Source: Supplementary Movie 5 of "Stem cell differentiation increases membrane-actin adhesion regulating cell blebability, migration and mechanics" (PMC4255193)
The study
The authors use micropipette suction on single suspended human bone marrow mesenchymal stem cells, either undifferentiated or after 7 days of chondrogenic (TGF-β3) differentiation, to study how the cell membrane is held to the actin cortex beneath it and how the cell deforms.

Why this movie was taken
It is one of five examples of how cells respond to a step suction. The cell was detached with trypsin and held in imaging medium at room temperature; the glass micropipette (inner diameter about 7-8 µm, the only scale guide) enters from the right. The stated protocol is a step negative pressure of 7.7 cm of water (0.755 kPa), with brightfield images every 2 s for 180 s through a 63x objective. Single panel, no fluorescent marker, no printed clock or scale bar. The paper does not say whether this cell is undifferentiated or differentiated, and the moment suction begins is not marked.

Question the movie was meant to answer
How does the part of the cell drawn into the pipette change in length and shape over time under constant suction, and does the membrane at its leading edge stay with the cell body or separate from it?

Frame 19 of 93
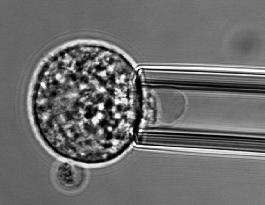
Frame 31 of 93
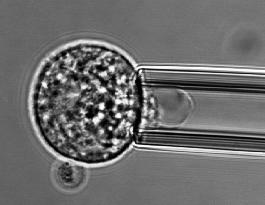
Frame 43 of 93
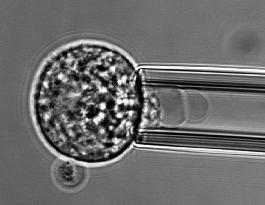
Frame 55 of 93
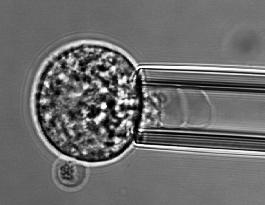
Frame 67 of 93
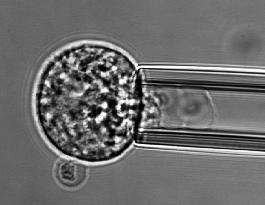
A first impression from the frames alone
The granular cytoplasm may compact like a drained sponge while clear cytosol fills the blebs. The granules keep their neighbours for minutes, yet rough comparison of the fixed close-ups suggests unequal shifts toward the pipette: about 1 µm near the far edge and about a third to a half of that near the centre and mouth. The outline also becomes a few percent smaller along and across the pipette axis. A rigid slide would shift all granules equally, and whole-cytoplasm flow would carry granules into the pipette. The pattern fits a connected organelle and cytoskeletal network that shrinks as fluid is squeezed through the retained cortex, which is poroelastic behaviour. If so, the later lengthening could be limited by drainage as well as by membrane adhesion. The displacements are estimates by eye from contact sheets.

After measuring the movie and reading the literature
Granular cell body condenses slightly during suction
In this one stem cell the granular interior stays connected and shrinks by a few percent as suction draws clear fluid into a glass pipette, but a cell with no clear bubble narrows in the same way, so the movie does not show that fluid drainage sets the pace.

The tests that would separate drainage from simple volume balance (depth imaging, tracer sizes, an osmotic change) cannot be run on one brightfield plane, and the check on the claimed gradient came out against it.

The reader saw the granular body holding together while clear fluid filled the blebs, and proposed a drained sponge. On the axis, the centre moves about 90% as far as the far edge, not a third to a half. Motion drops at the mouth only where the pipette rim covers the cell, and a rigid slide behind a fixed rim gives the same drop.

A small compaction is present in this one cell. The granule pattern stays recognisable from frame 19 to 93 (correlation 0.88), narrowing 4.2% across and 1.3% along the axis; controls with known strain were recovered. In-plane area falls in all six masks, by 2.7 to 5.5%, more on the mouth side than the far side. The outline loses about 9% of modelled volume. Few granules can have left, since they moved only about 5 px. A network that stays while volume leaves becomes denser. Depth is unseen, so volume compaction is inferred.

The other movies weaken the link to blebs. Narrowing repeats in 3 of 3 trackable cells, including Movie 1, which forms no bleb. Area loss is robust in 2 of 3; in Movie 2, with the longest clear bleb, its sign depends on the mask. These trackings are weaker, with correlations near 0.7. Within Movie 5 the strain rate is steady through the start of the second bleb and continues while the leading edge is nearly still. Hidden bleb growth or water loss could explain the latter. The near-far difference could be drainage or funnelling toward an opening; Movie 1 shows it without a bleb.

In what I read, the source paper does not measure body strain or volume during aspiration. It treats the cell as incompressible, and its bleb model has one drag term. Figures 1, 3, 4 and S5 show granules behind clear blebs but plot lengths, moduli and edge fluorescence. The idea is published: a porohyperelastic model of stem-cell aspiration (PMC3287019) is nearest; Darcy flow in cytoplasm (PMC13008352) and body contraction during bleb inflation (PMC6391022) are known.

Verdict: a modest condensation of a connected granular body in one cell, best read as volume balance with funnelling. What is new is only a measured strain in this setting; drainage as a rate limit remains untested.

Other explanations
1. Drainage-limited poroelastic compaction as proposed (about 15%). For: connected shrinking network beside clear blebs; more strain in the mouth-side half than the far half. Against: funnelling gives the same near-far difference, and no-bleb Movie 1 shows it too; the claimed displacement gradient is mostly the rim; the strain rate is steady through the start of the second bleb, -0.0015 per frame at frames 19-31, -0.0017 at 31-43, -0.0015 at 43-53, and stays -0.0015 then -0.0012 while the front is nearly still. Poroelastic constants of tens of µm2/s (recalled, not checked) imply seconds to tens of seconds over 12 µm, not minutes. A slower rate set by the cortex is not excluded.
2. Ordinary incompressible convergent flow (about 15%). For: lateral narrowing near the mouth, slight axial stretch in the mouth-side half; fits much of Movie 2. Against in the main movie: needs axial stretch of twice the lateral narrowing; got -1.3% overall and at most +1.1% near the mouth against about +10% needed. Unequal strain in depth could rescue it.
3. Optical, focus or out-of-plane turning (about 5%). For: pipette edges shift 0.9%. Against: flat sharpness, edge and ring fits agree, granule pattern persists.
4. Water leaving the whole cell could add a few percent: body loss seems to exceed pipette gain. Hidden filling of the bore above or below focus explains this equally well.

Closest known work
Nearest: PMC3287019 (opened). Finite-element micropipette aspiration fitted to mesenchymal stem cell data, with a porohyperelastic version using Darcy flow; concludes that compressibility and fluid flow affect creep. Same method, cell type and idea. Differs: simulation, no internal displacement map, no blebs. Left as new: a measured in-plane granule strain in one aspirated blebbing cell.
PMC13008352 (opened): fluid-filled-sponge cytoplasm, Darcy flow from a pipette, pressure gradients on depressurisation, cell radius varying under 5% over 10 min in 3 cells. Differs: whole-cell patch, HeLa and M2 cells.
PMC6391022 (opened): zebrafish germ cell body contracts as a bleb inflates, total volume unchanged. Differs: no suction; tracks cytoplasmic flow, not a retained granular network.
PMC8649806, PMC11436441: seen in search only. PMC9941065 (opened): cytomatrix isolated by lysis, not close.

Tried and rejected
Chained patch tracking gave a false contraction of up to 1% in a zero-strain control; replaced by direct affine registration, which passed both controls. A phase-correlation call failed on a wrong argument and was redone. Pipette-wall affine strain along x is degenerate and not used. Automatic leading-edge detection misfires in isolated frames such as 5 and 89, so the kymograph was used as a check. Movie 3 dropped for lost correlation and ragged outline. Movie 2 frames with passing debris excluded from slab, volume and mask fits. My first draft said the same strain repeats in 3 of 3; the mask test narrowed that to lateral narrowing. Tests the claim still needs and that cannot be run here: depth imaging, tracer beads of several sizes, an osmotic change, a pre-suction baseline (2 frames only) and a cell without suction.

